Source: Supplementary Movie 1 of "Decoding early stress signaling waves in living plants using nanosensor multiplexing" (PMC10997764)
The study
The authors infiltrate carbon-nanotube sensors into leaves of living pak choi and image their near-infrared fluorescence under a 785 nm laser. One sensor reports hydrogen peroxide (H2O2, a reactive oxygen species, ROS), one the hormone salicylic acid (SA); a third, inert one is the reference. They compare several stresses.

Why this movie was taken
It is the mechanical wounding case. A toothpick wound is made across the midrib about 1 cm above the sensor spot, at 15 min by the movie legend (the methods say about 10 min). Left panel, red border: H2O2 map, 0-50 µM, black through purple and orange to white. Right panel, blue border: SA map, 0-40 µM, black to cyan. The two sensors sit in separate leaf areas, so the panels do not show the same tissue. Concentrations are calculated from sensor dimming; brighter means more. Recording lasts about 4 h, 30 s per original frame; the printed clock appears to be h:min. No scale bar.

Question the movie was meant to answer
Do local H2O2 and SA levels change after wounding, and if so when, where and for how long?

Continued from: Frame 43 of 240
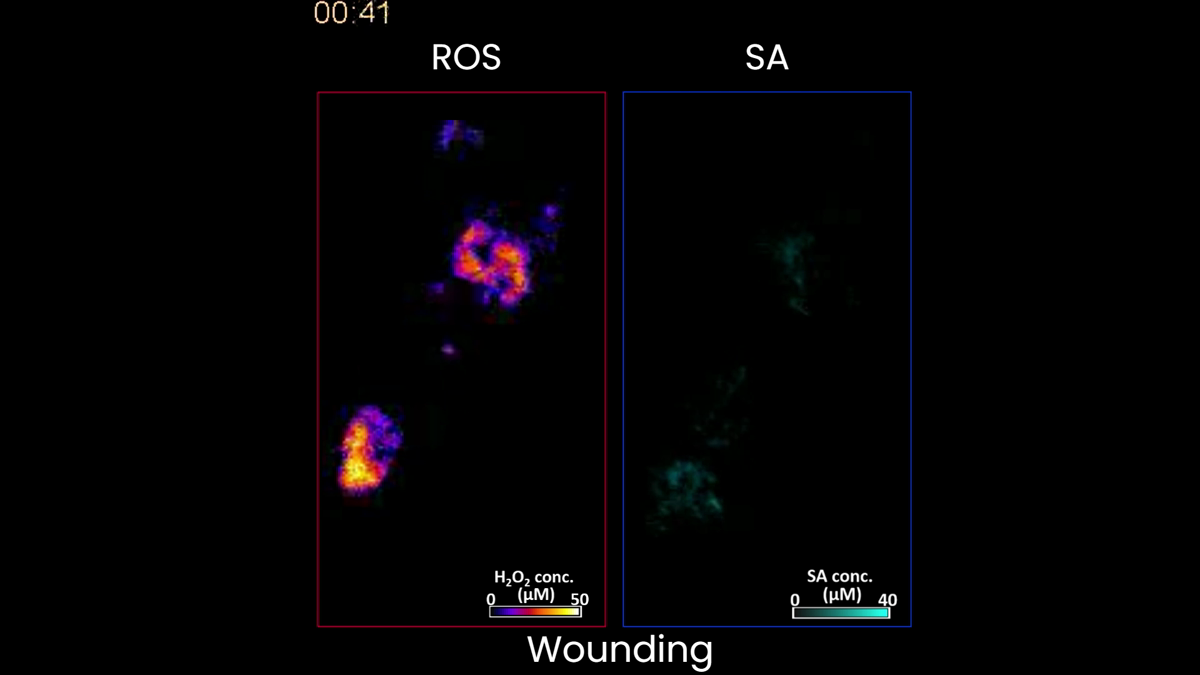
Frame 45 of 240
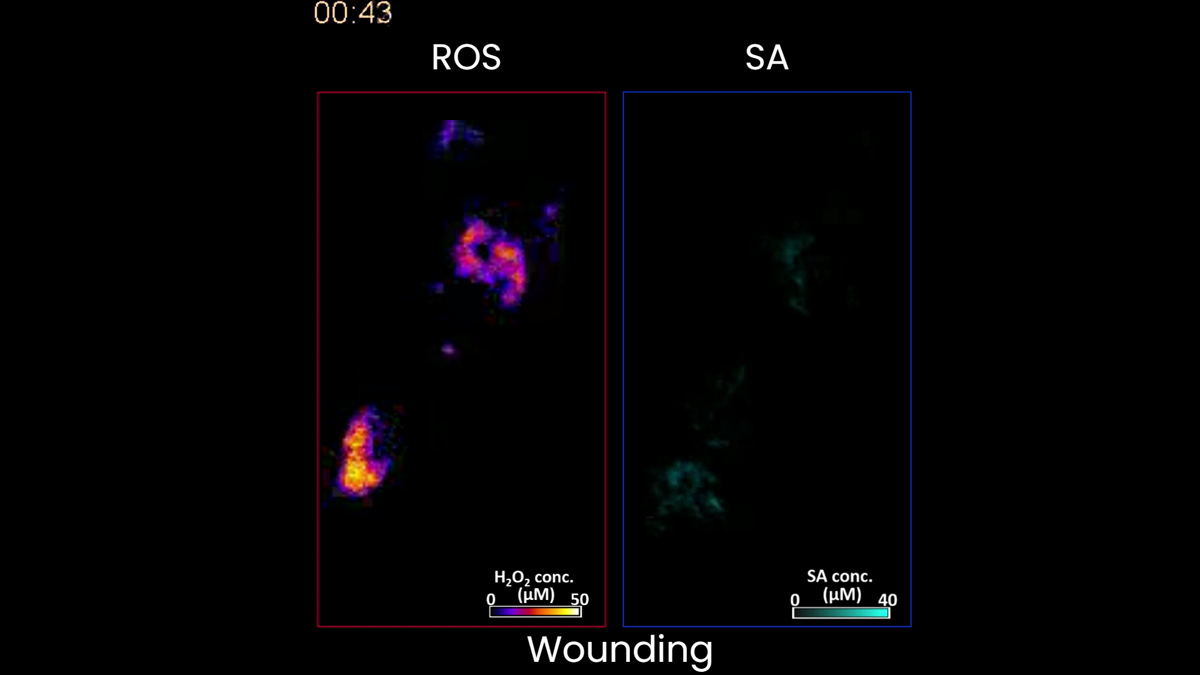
Cells in the inner half of the lower cluster have now nearly finished clearing their H2O2, while those along the flank and tip still hold most of theirs. By 00:43 the inner tissue has dropped from about 10-15 µM to near the bottom of the scale, mostly early in the interval, whereas flank and tip slip only slightly, to about 35-40 µM. H2O2 diffusing freely would blur such a steep boundary within minutes, so production probably continues on one side while catalase and peroxidases dominate on the other. Uneven sensor loading could sharpen the contrast.

The central cluster keeps declining, to about 15-25 µM, and again the side facing the lower cluster weakens first: its early core loses about 10 µM while the rim around the dark pocket holds near 20 µM. This mirrors the lower cluster, where the outer end also lasts longest, and so strengthens the idea of a pulse moving away from the gap in both directions. The isolated spot in the gap remains steady, and the outlying patch beyond the central cluster keeps its slight earlier gain.

SA dips slightly, so its latest rise has not continued.

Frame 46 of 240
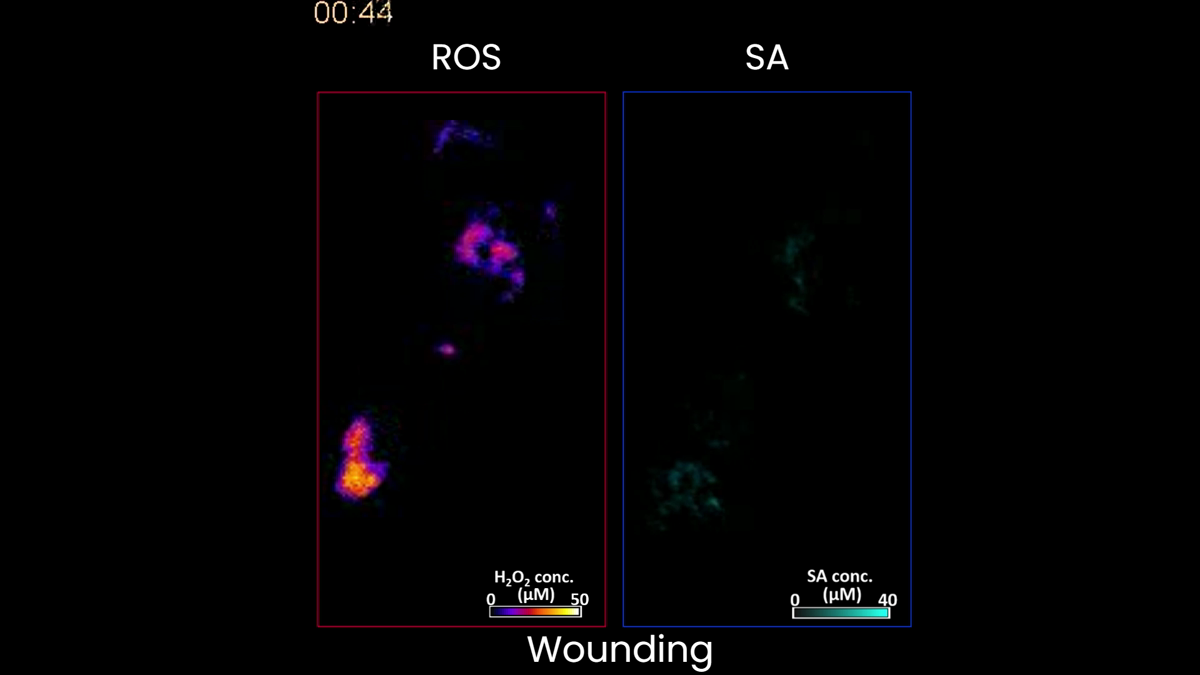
Recovery has now reached the flank of the lower cluster, so the cells that held their H2O2 a minute ago are starting to lose it. By 00:44 the flank falls from about 35-40 to 25-30 µM, while the tip slips only to about 35 µM. The order of decline, core then flank then tip, repeats the order of the rise. Core and flank each spent very roughly 8-12 minutes above 30 µM, so each area probably runs a similar, self-limiting pulse, with RBOH activity fading while catalase and peroxidases keep working.

The central cluster also drops. Its original core has all but cleared and the outer limb of its later neighbour falls to 10 µM or less, leaving mainly the rim around the dark pocket at about 20 µM. Surrounding tissue gains nothing, which favours breakdown over spreading.

SA falls by a third or more in both its areas over the same minute. Because that sensor sits in different tissue, a shared optical or reference change probably adds to this step in both maps. It cannot be uniform, since the isolated H2O2 spot holds or brightens slightly, and it cannot explain the orderly sequence within each cluster.

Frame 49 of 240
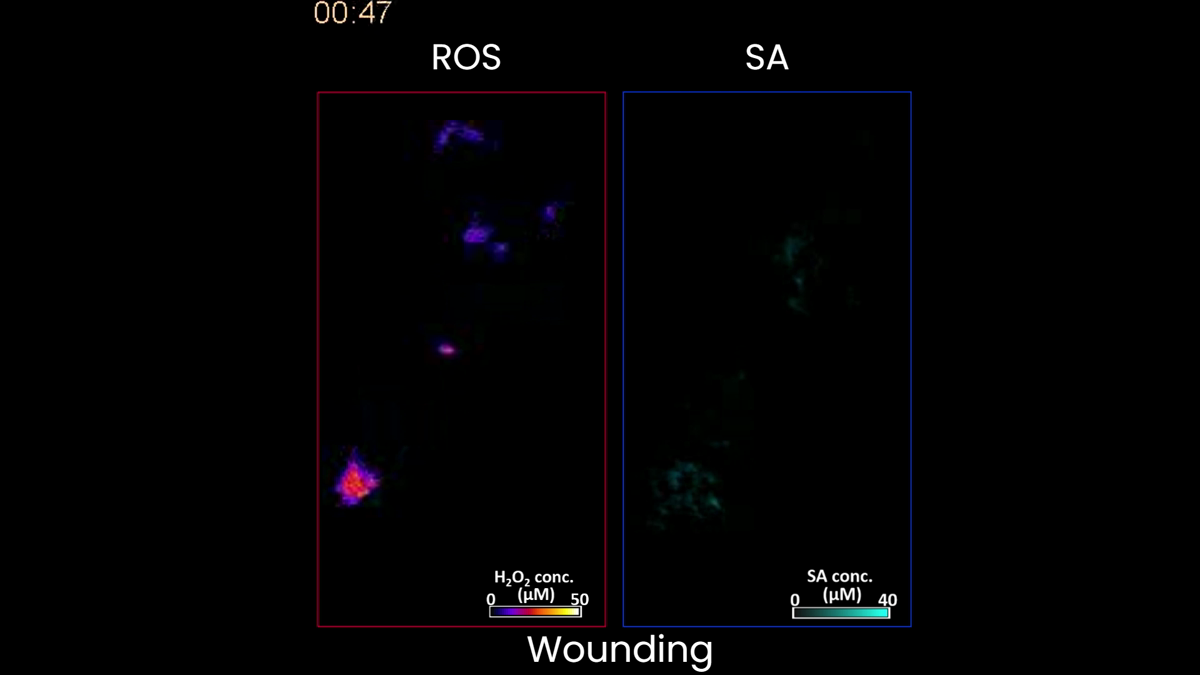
Most responding cells have now cleared their H2O2 back toward the starting level, about 30 minutes after wounding. By 00:47 the flank of the lower cluster has faded out, and the tip, the last area of that cluster to rise, has fallen from about 35 to roughly 20-30 µM. The tip spent about 9 minutes above 30 µM, much like the flank and a little less than the core, which supports a delayed but similar self-limiting pulse in each area.

The rim of the central cluster drops to about 10 µM, mostly in the last step, and the later neighbour disappears. Nearby tissue gains nothing comparable, so cells are probably breaking H2O2 down after RBOH activity wanes. The tip steps down at the same moment, so a shared optical change may contribute.

The isolated spot, a small side spot and the outlying patch beyond the central cluster persist at low levels. Their cells may sustain slow production, or the sensor there may recover poorly.

SA rebounds at 00:46 and falls back by 00:47, in both its areas together. Such joint swings within a minute or two look more like a shared optical or reference fluctuation than hormone turnover, so there is no delayed rise to read yet.

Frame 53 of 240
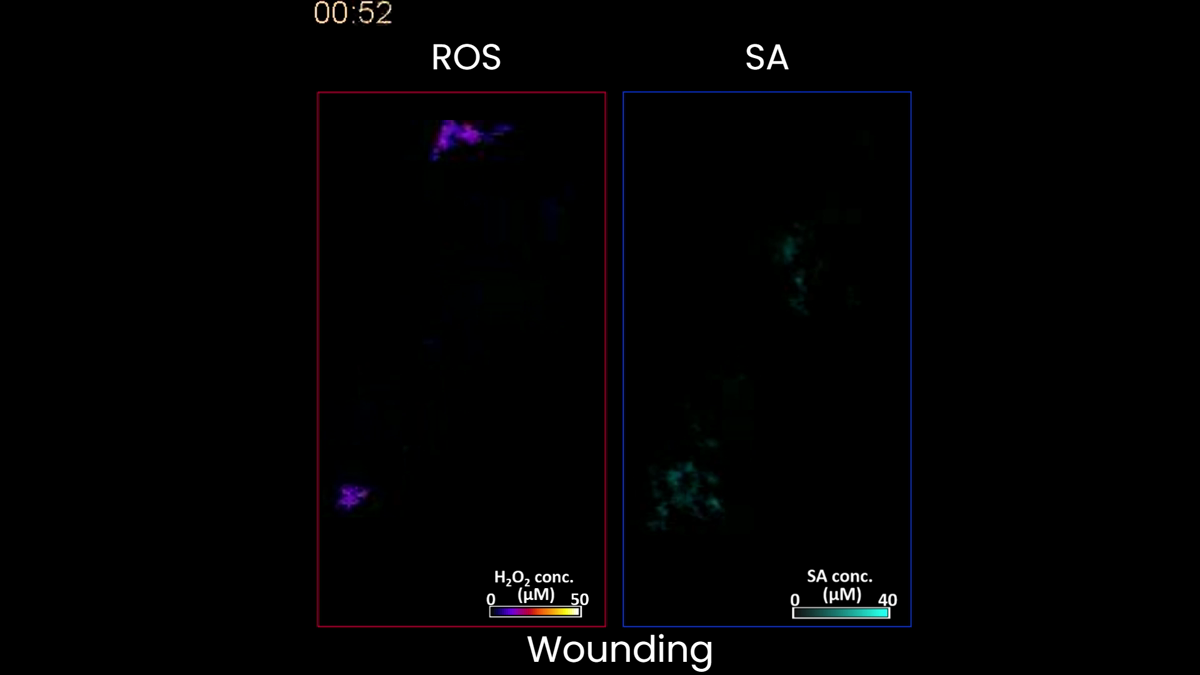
The main H2O2 pulse is ending, about 35-40 minutes after wounding, as cells in nearly all the early sites finish clearing it. By 00:52 the central cluster and the small side spot have faded out, and the tip has halved to roughly 10-15 µM, so catalase and peroxidases probably now face little new production. The isolated spot, steady for many minutes, fades quickly from about 00:50. Its sensor can therefore recover, which weakens my suggestion of poor recovery there.

The outlying patch beyond the central cluster does the opposite, widening and rising from very roughly 5-10 to 15 µM, mostly around 00:50-00:52. Of all the responding tissue on that side it lies farthest from the gap between the two clusters, so it may be the outward-moving pulse arriving late and weakened. Its flat outer margin may be cut off by the analysis area.

SA brightens in both its main areas, back toward its level at 00:46. It has swung this much before, so this cannot yet be called a new response.

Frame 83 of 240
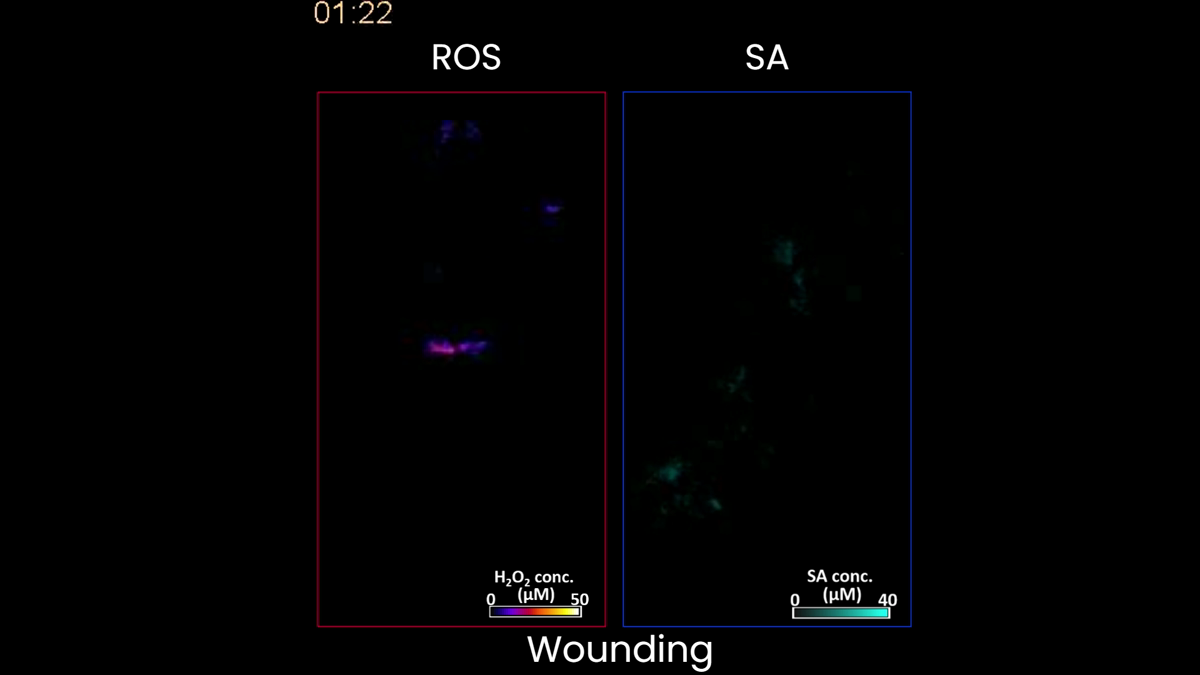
The leaf has finished its main H2O2 pulse and now shows only small, slow, local changes, more than an hour after wounding. The tip of the lower cluster clears by 00:56, so every part of that cluster has recovered. The outlying patch beyond the central cluster holds near 15 µM until about 00:56, then sinks to roughly 5 µM or less over some 20 minutes. It never built into a strong pulse, so the outward-moving response probably ended weakly there.

A thin streak in the gap between the two former clusters, where the isolated spot had been, behaves differently: after a faint start around 00:56-00:59, it lengthens and climbs steadily from 01:07 to roughly 20-25 µM. A weaker spot near the side of the patch appears by 01:16. These cells may be producing H2O2 again, perhaps along a minor vein, but the rise is far slower than the burst. Gradual leaf movement could also create such a narrow streak.

SA loses more than half of its earlier gain in the lower area and fades in the upper one, while a faint patch reappears between them. The first SA rise was therefore a transient that followed roughly the same hour as the H2O2 pulse. Cells may have removed a little SA made early, but drift of the sensor would look the same.

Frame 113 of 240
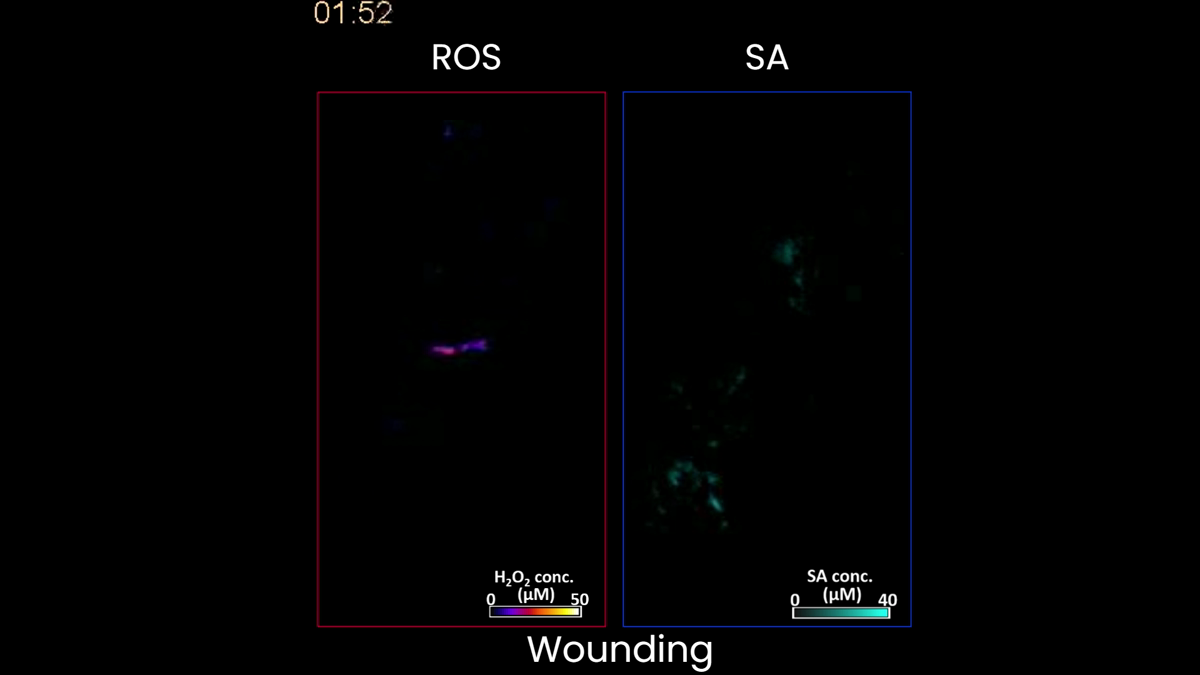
The leaf's salicylic acid (SA) is now starting a second, slower rise, about 90 minutes after wounding and well after the main H2O2 pulse ended. SA in the lower area first sinks a little further, to its low point at about 01:34, then strengthens step by step to 01:52. The strongest spots go from about 7-8 to 15-17 µM and weak spots appear around them, while the upper area gains less. The summed signal is still below its early high at 00:41, so the response is not yet larger, only more concentrated. The delay would fit a pathway that first needs new enzyme: in Arabidopsis, stress-induced SA depends largely on ICS1 (PMC11416591), a gene that stress switches on. A rise is not a given, since wounded Arabidopsis rosettes showed no clear systemic SA pattern at one hour (PMC6218591). Whether H2O2 triggered it here is a guess, and baseline drift is still possible.

H2O2 stays low almost everywhere. A few cells flare weakly between 01:26 and 01:37, then clear by 01:41, and the outlying patch shrinks to a small spot. The thin streak stops climbing and holds at about 20-25 µM. Its production and removal may balance, but H2O2 should blur outward over half an hour, so such a narrow, fixed shape strengthens the case for an optical or sensor effect.

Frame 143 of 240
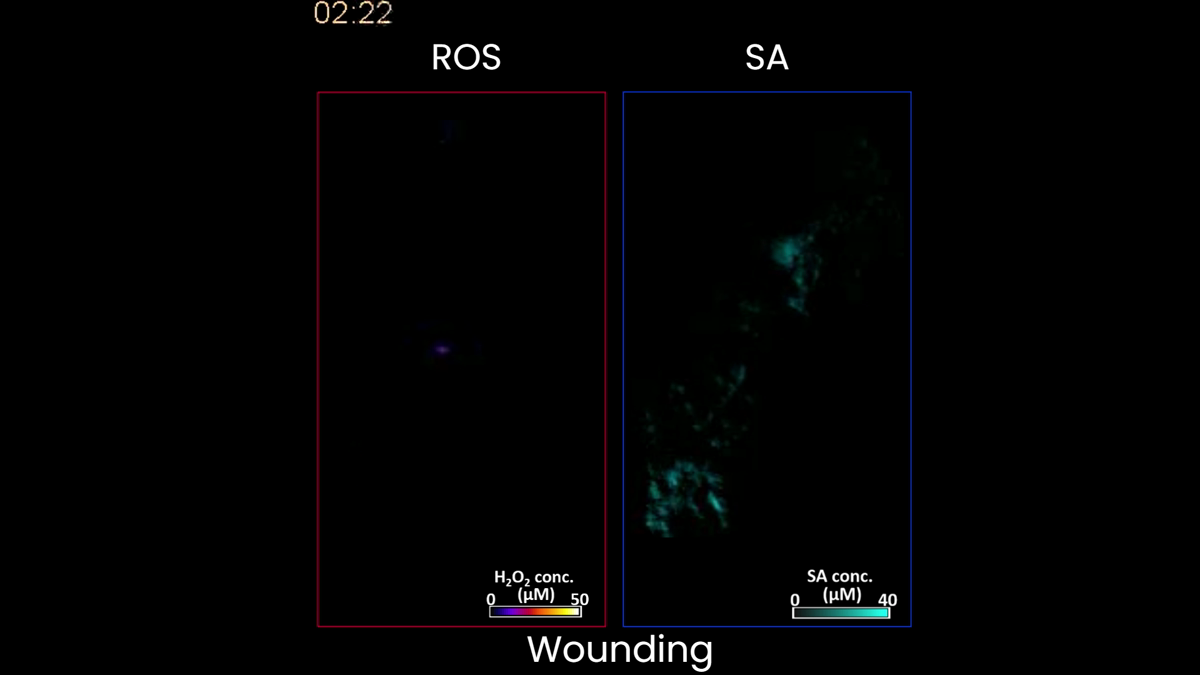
The leaf keeps accumulating SA about two hours after wounding, and the rise now involves many more sites. In the lower area the summed signal grows three- to fourfold, mostly between 02:02 and 02:08, as weak spots fill in and join the stronger ones; the strongest sites reach roughly 20-23 µM. The upper area grows about as much in proportion, and faint signal later appears between the two areas and beyond the upper one. Sites brighten in place with no moving front, so cells are probably making SA locally, although SA can move between cells and weaker sites may only now be crossing the display threshold. SA now stands far above its early transient, which favours a real response. On top of the trend, both areas jump up and down together by a third or more from one frame to the next, so single steps are probably optical or reference fluctuations, and slow drift of this sensor remains possible.

H2O2 is nearly back to its starting level. One limb of the streak fades around 02:01, returns faintly, and is gone by about 02:10, leaving a spot near 10 µM or less; it was reversible, though this does not rule out leaf movement. A small site flares around 02:01-02:11, then clears. SA therefore rises without sustained high H2O2 in the neighbouring patch; an earlier H2O2 trigger remains possible.

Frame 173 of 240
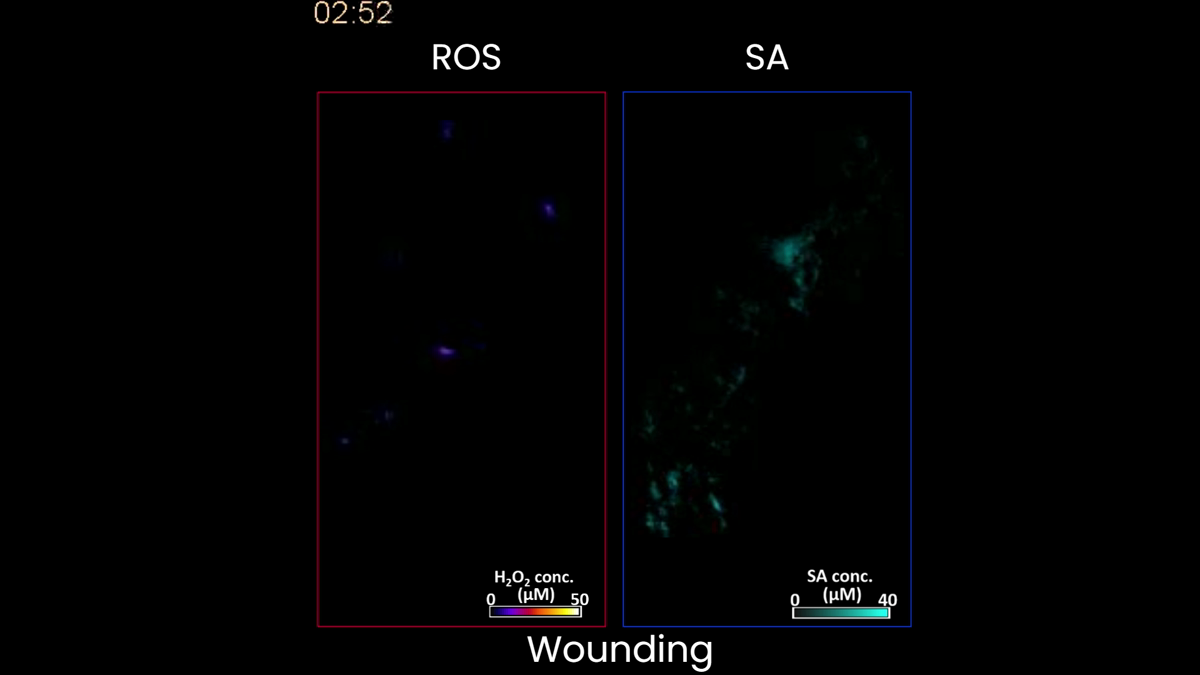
The SA rise has peaked in the lower area, and its cells are beginning to lose the hormone about two and a half hours after wounding. SA there holds until about 02:31. The weaker tissue joining the strongest sites then fades step by step to 02:52, leaving separate spots near 20 µM. The upper area holds or gains slightly, so a uniform drift of the sensor cannot explain the loss, although local leaf movement could. Synthesis has probably slowed while SA is removed. In Arabidopsis, cells attach glucose to SA and store it in the vacuole, or hydroxylate it, but the movie cannot show which route acts here.

H2O2 rises again weakly. The remnant of the streak regains perhaps 15 µM, and several scattered spots appear by 02:46-02:52, mostly at or below 10 µM. They form no front and stay far below the first burst, so sporadic local production or sensor fluctuation is likelier than a second wave.

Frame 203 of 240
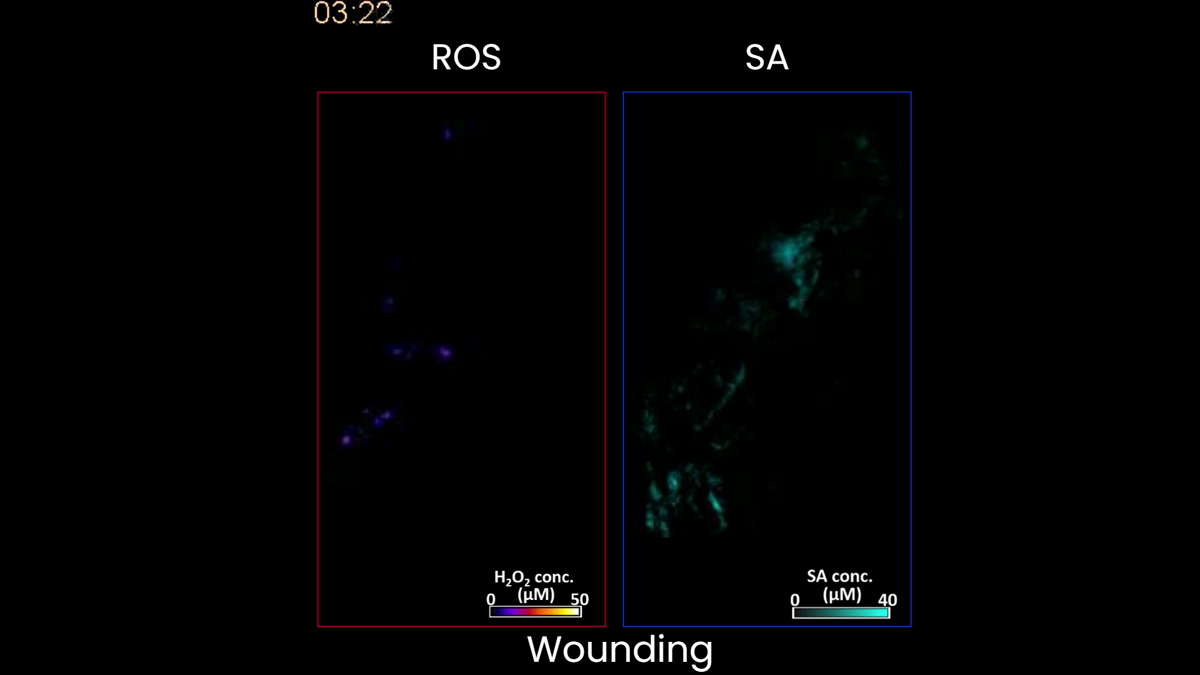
The leaf raises its SA again about three hours after wounding, reversing much of the loss I described in the lower area. Signal there stays low until about 03:01, climbs mostly by 03:07, and ends about two thirds above its 02:52 level, with the strongest sites near 22-25 µM. The upper area gains too, by nearly half. Synthesis probably exceeds removal (conjugation, hydroxylation or export) again. Because both areas climb in the same few minutes, a shared optical or reference change could account for part of it. A thin line of tissue between the two areas also roughly doubles, extending from its upper end mostly by 03:11 and then persisting. Cells along a minor vein may be making or receiving SA, but a leaf fold or uneven loading could give the same shape.

H2O2 remains low and patchy. One side spot clears by 03:01, the streak remnant persists, and a weaker site appears beside it. Small spots in the former lower cluster's region brighten, fade by 03:11 and return by 03:16, which suggests sporadic production or sensor fluctuation. There is no second wave, so high SA here is not accompanied by a renewed H2O2 burst.

